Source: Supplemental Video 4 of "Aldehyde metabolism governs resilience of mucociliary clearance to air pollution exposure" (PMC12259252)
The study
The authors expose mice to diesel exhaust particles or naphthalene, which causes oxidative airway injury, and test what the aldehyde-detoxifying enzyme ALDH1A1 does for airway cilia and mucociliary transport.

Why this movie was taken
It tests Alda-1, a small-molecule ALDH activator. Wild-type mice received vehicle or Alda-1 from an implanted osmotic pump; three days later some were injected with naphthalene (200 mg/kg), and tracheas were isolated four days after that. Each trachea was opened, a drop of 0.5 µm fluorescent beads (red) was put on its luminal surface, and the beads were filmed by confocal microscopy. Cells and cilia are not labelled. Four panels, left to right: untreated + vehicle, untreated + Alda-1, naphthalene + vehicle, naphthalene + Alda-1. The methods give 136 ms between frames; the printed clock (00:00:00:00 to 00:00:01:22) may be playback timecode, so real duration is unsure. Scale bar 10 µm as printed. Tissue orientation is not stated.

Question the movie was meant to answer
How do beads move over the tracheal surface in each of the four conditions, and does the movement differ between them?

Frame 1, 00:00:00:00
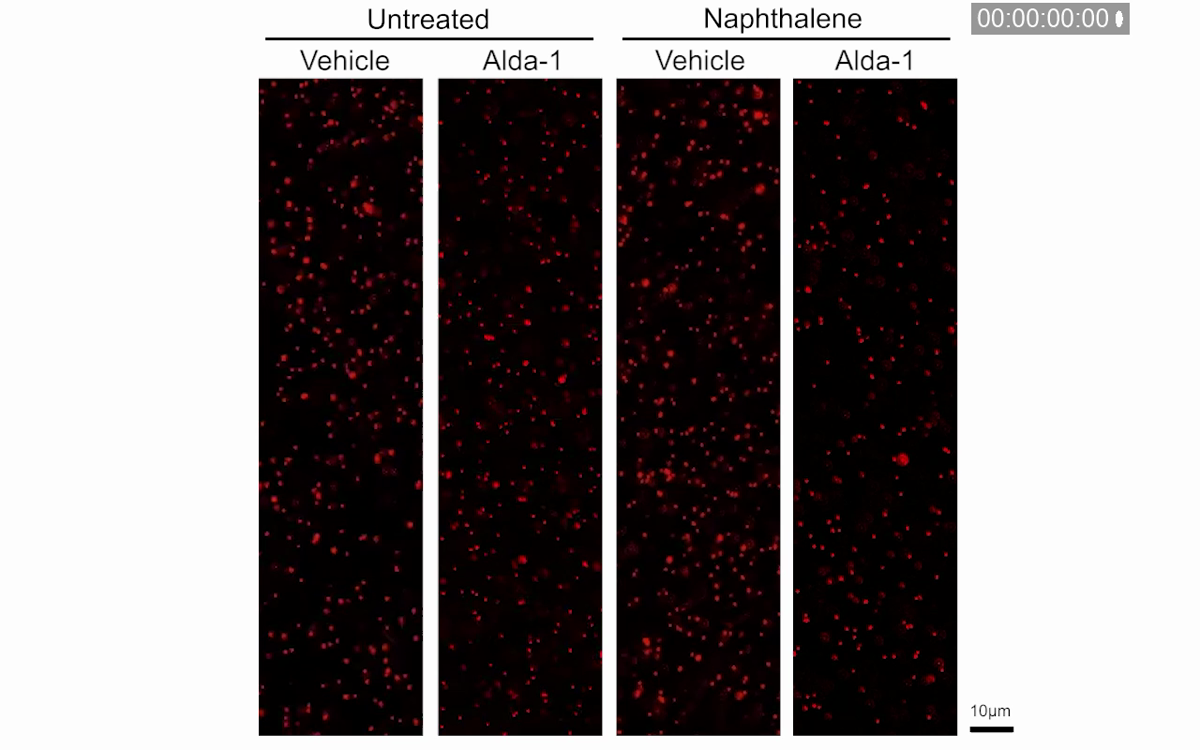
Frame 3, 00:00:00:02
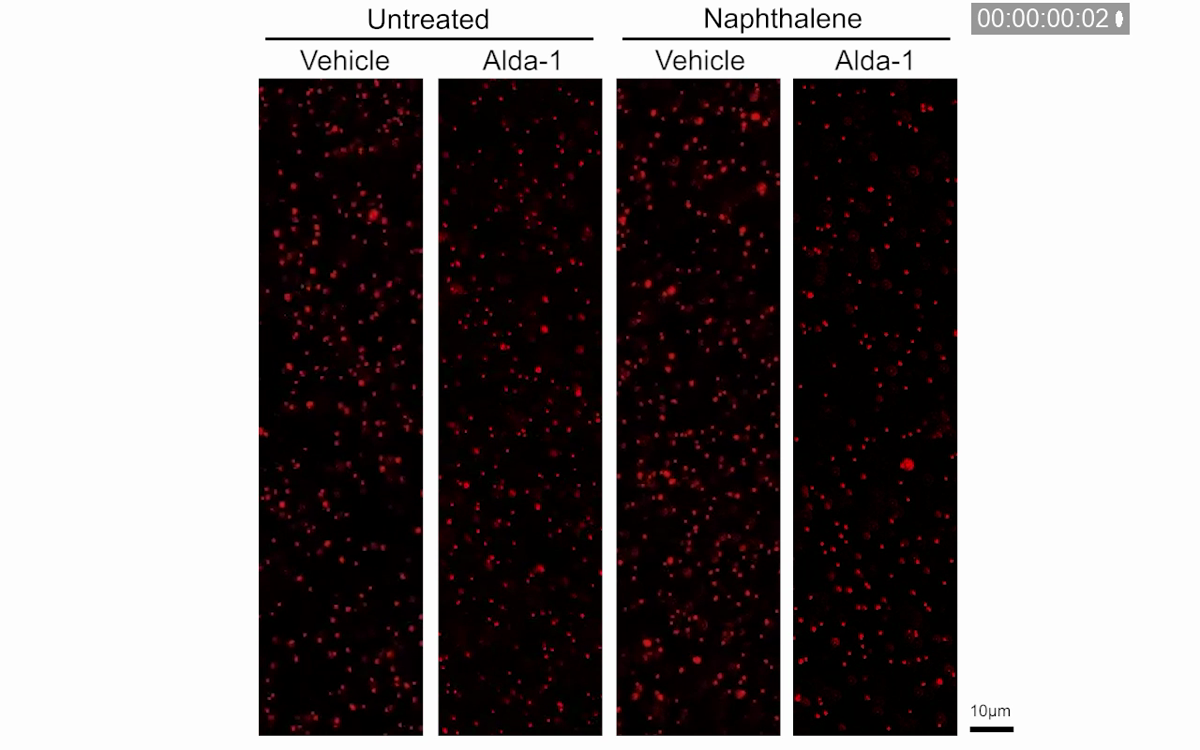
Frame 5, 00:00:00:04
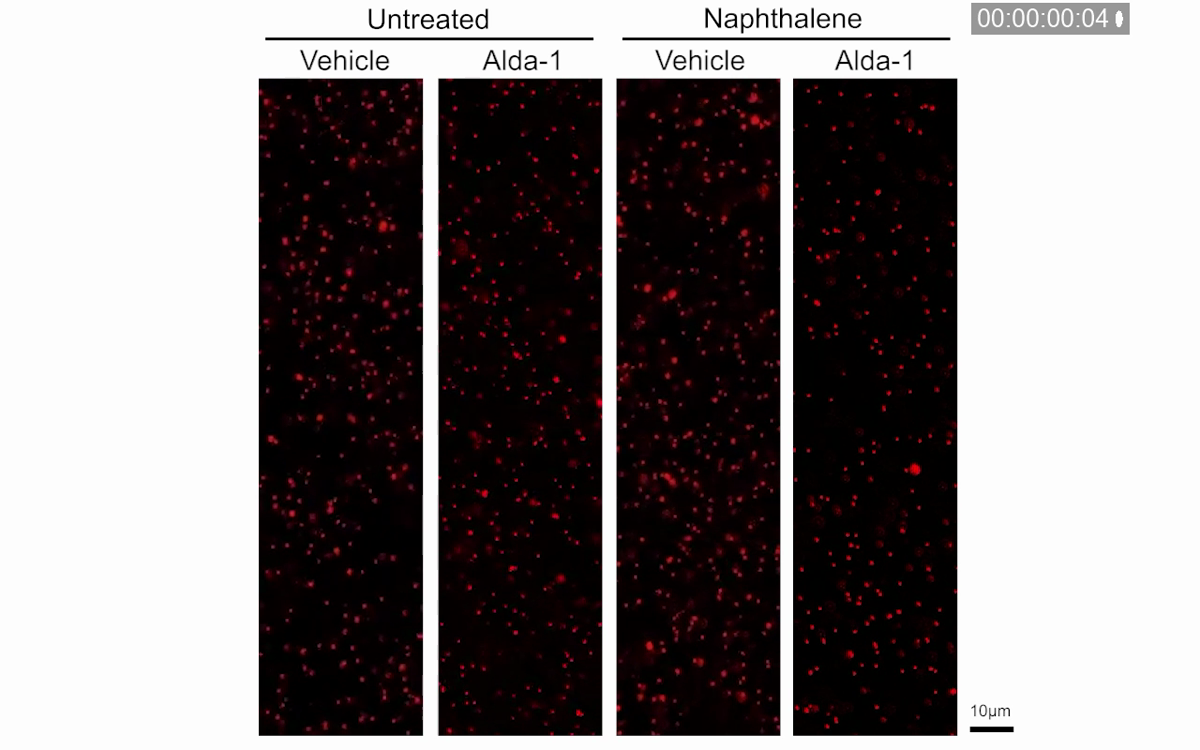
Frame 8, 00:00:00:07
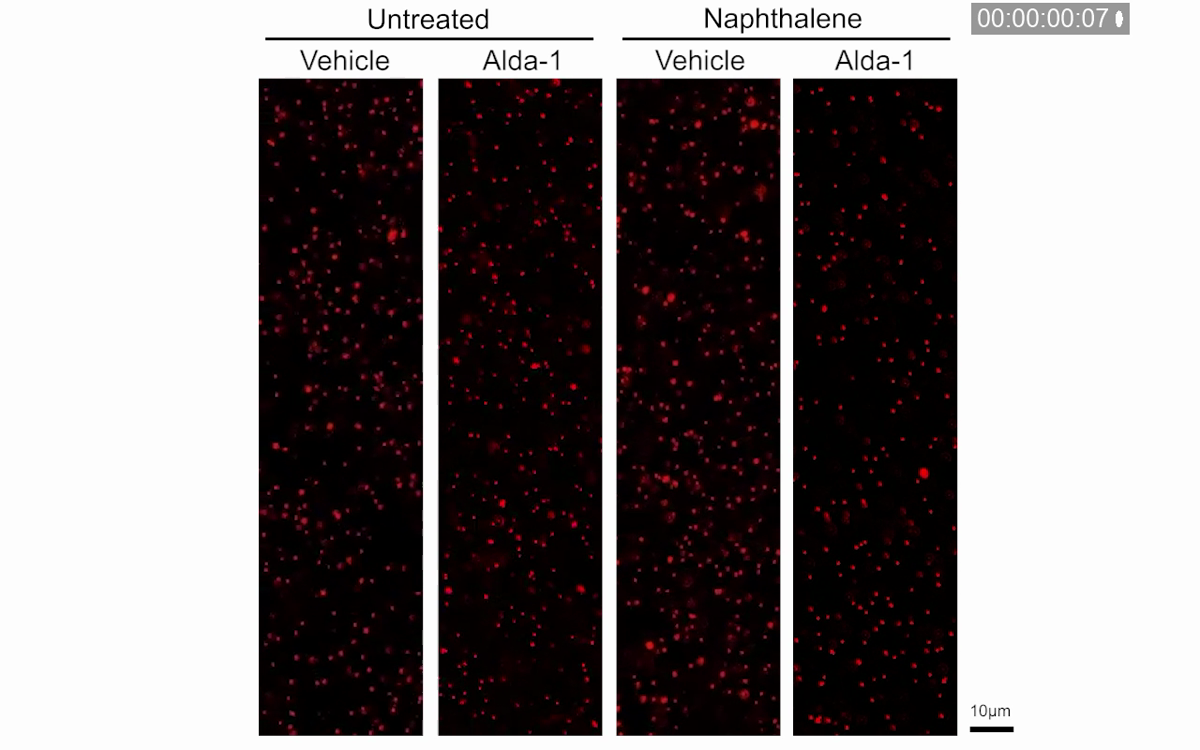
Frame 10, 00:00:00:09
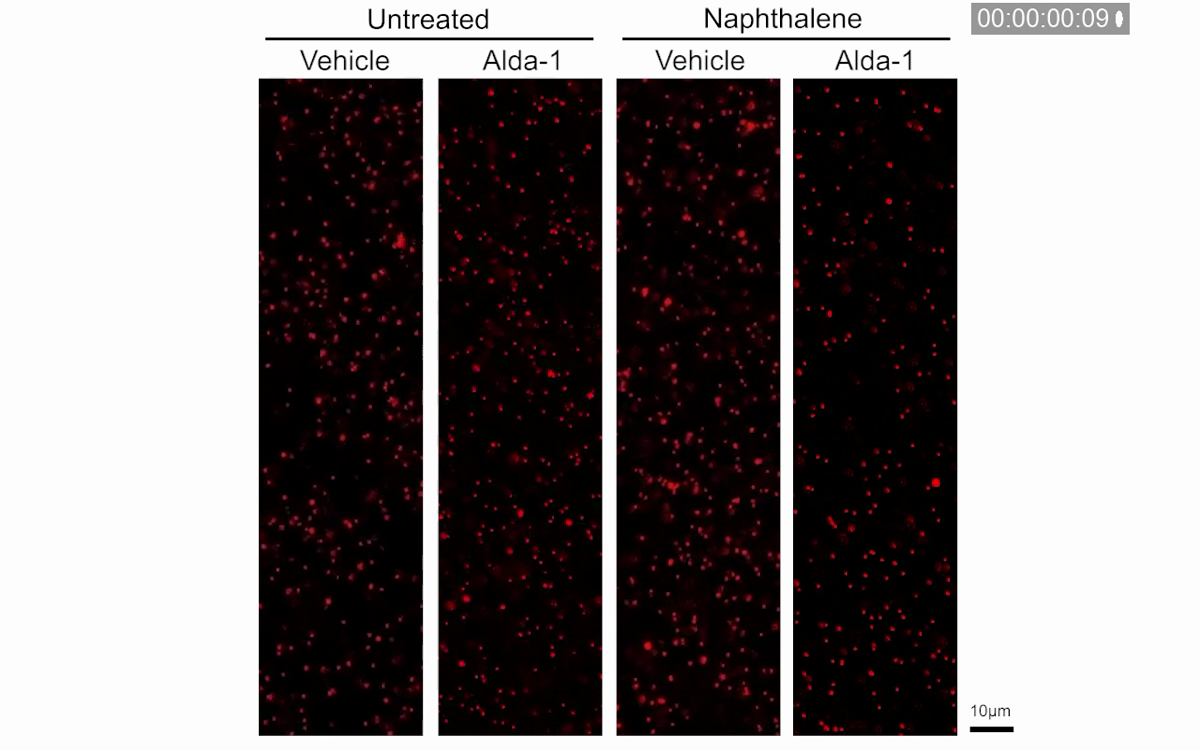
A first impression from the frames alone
Alda-1 adds about the same absolute transport with or without naphthalene. Seen: mean bead travel over the movie was about 59 µm (untreated + vehicle), 89 µm (untreated + Alda-1), 9 µm (naphthalene + vehicle) and 45 µm (naphthalene + Alda-1). Alda-1 therefore goes with a gain of about 30 µm without injury and 36 µm after it. Put the other way, naphthalene goes with a loss of about 50 µm under vehicle and 44 µm under Alda-1. On an additive scale there is almost no interaction. On a ratio scale there is a clear one: naphthalene leaves about 15% of the matched control under vehicle and about 51% under Alda-1. Inference: these fields cannot tell true protection from injury apart from a general boost of ciliary drive that partly offsets an unchanged injury. Comparing naphthalene + Alda-1 only with untreated vehicle hides this, because its drug-matched control is faster. With one field per condition, chance placement could also produce the pattern.

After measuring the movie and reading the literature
Equal Alda-1 gains rest on single fields
The bead speeds were read correctly, but with one field per condition, and one undrugged control field elsewhere in the paper moving almost as fast as the drug-treated one, the movie cannot show that Alda-1 adds the same transport with and without injury.

Cilia lining the trachea sweep fluid along, and beads on the surface show how fast. The first reader noted that Alda-1 went with about 30 µm more travel in healthy trachea and 36 µm more after naphthalene, and asked whether the drug boosts cilia generally instead of helping them after injury.

What is missing comes first. There is one field per condition, no other movie contains Alda-1, and neither replicate speeds nor an acute-drug test is available. Cause is untested.

The numbers hold in 4 of 4 panels: about 59, 89, 9 and 45 µm, by panel correlation and bead linking, with test shifts recovered. Playback skips frames in a pattern shared by 12 of 12 bead fields, so ratios are safer than micrometres, which the Methods field size would make 1.69 times larger.

The inference is weak. Five uninjured, undrugged fields span 1.85-fold, giving an interaction of 5.6 µm with a 95% interval of -83 to +94. The injured + Alda-1 field moves 2.7 times faster at its bottom than its top, so the injured gain is 10 to 55 µm depending on band.

The re-check also went against me. The wide scatter comes mainly from one of the five fields. Without it the healthy Alda-1 field stands out (p 0.017), and 4 of 5 choices of control keep the two gains within 7 µm. Even then the interval, -37 to +48 µm, does not establish additivity. 'Undetermined' is therefore better supported than 'shown to be coincidence'.

A pure booster remains unlikely. A drug that speeds beating should multiply the flow that remains (inference; serotonin roughly doubles both beat rate and transport), lifting 9 to about 13 µm, not 45. In Fig 6, after naphthalene, uniformity, linearity and lung acetylated tubulin rise with Alda-1; in 3 untreated mice per group uniformity is flat and tubulin does not rise. Free MDA falls, but after diesel exposure. Tracheal ciliated cells were not counted here, and the movie's own ratio-scale interaction is not significant.

The reader is right that these fields cannot separate the models. The paper's 'no impact' of Alda-1 alone rests on near-ceiling ratios that compress speed: nine fields at uniformity 0.97-0.99 span 2.1-fold in speed, though faster fields still rank higher. No figure or supplement viewed plots bead speed.

Verdict: sound measurement, sampling-limited pattern. A baseline speed effect is possible (about 17%), and re-measuring speed in the authors' existing recordings would test it.

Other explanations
A. Better repair or protection after injury (the paper's reading; about 70% as main cause of the rescue, compatible with the above). For: after naphthalene, Alda-1 raises uniformity about 0.63 to 0.82, linearity about 0.61 to 0.74 and lung TUBA about 0.46 to 0.70 (n up to 12 and 7 mice, by eye), while untreated uniformity is flat (0.93, 0.94; 3 mice each) and TUBA is 1.0 against 0.78. The unedited Fig 6D blot has ten lanes without group labels, two of them clearly faint, actin even. BALF free MDA falls, after DEP not naphthalene. Against: untreated ratios are near ceiling and n = 3; TUBA is whole-lung acetylated tubulin; untreated linearity is slightly higher with Alda-1 (about 0.78 to 0.83). The movie's log-scale interaction (3.3-fold) is not significant: t 2.46, p 0.069 with uninjured scatter, z 0.8 with the spread of three injured control-genotype fields from different protocols.
B. General booster over unchanged injury, no repair effect (about 8%). For: untreated + Alda-1 is the fastest of 12 fields; near-equal absolute gains. Against: a beat-rate stimulant should multiply remaining flow (inference), giving 8.8 x 1.51 = 13 µm, not 45; TUBA does not rise without injury.
C. Baseline speed rise plus repair (about 17%): not excluded.
D. Measurement artefact: unlikely for relative speeds; within-field bead sharpness does not predict speed (12 of 12 fields, rho -0.04 to 0.09). Height of the focal plane above cilia between fields is untested and could by itself change speed.

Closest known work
Nearest: PMC12259252, the source (opened): same design and rescue, in direction ratios. Left as new is only a speed reading of one field per group.
PMC2654158 (passages opened): mouse trachea particle speed; serotonin raises it 38.9 to 83.4 µm/s with beat frequency 8.9 to 17 Hz, what a true booster looks like. No Alda-1 or injury; submerged preparation.
PMC3626944 (passages opened): short acetaldehyde exposure (100, 250 µM) did not significantly change ependymal or respiratory beat frequency; different aldehyde and time scale.
PMC7883597 (passages opened): Alda-1 pretreatment lessens hyperoxic lung injury; groups were normoxia, hyperoxia, hyperoxia + Alda-1; no cilia.
PMC6699483 and PMC11833126 (abstract openings only): Alda-1 and epithelial barrier; scale dependence of interactions.
Searches found no paper on Alda-1 and bead speed in uninjured airway; the search covers titles and abstracts of open papers only.

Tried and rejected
A check filtered before cropping, so white panel borders made false zero-shift peaks; discarded for a check. Uneven playback timing as the cause of speed differences: rejected (shared by 12 of 12 fields). Within-field focus: rejected. Band bootstrap interval (-5 to +14 µm): covers within-field scatter only, not used. My first wording that the ratios 'discard speed' is withdrawn: among 9 fields with uniformity 0.97-0.99 speed spans 2.1-fold, but uniformity still ranks with speed (rho 0.93), so the ratio compresses speed. My first use of log-scale z 2.5 as support is withdrawn: p 0.069, and z 0.8 with injured scatter.

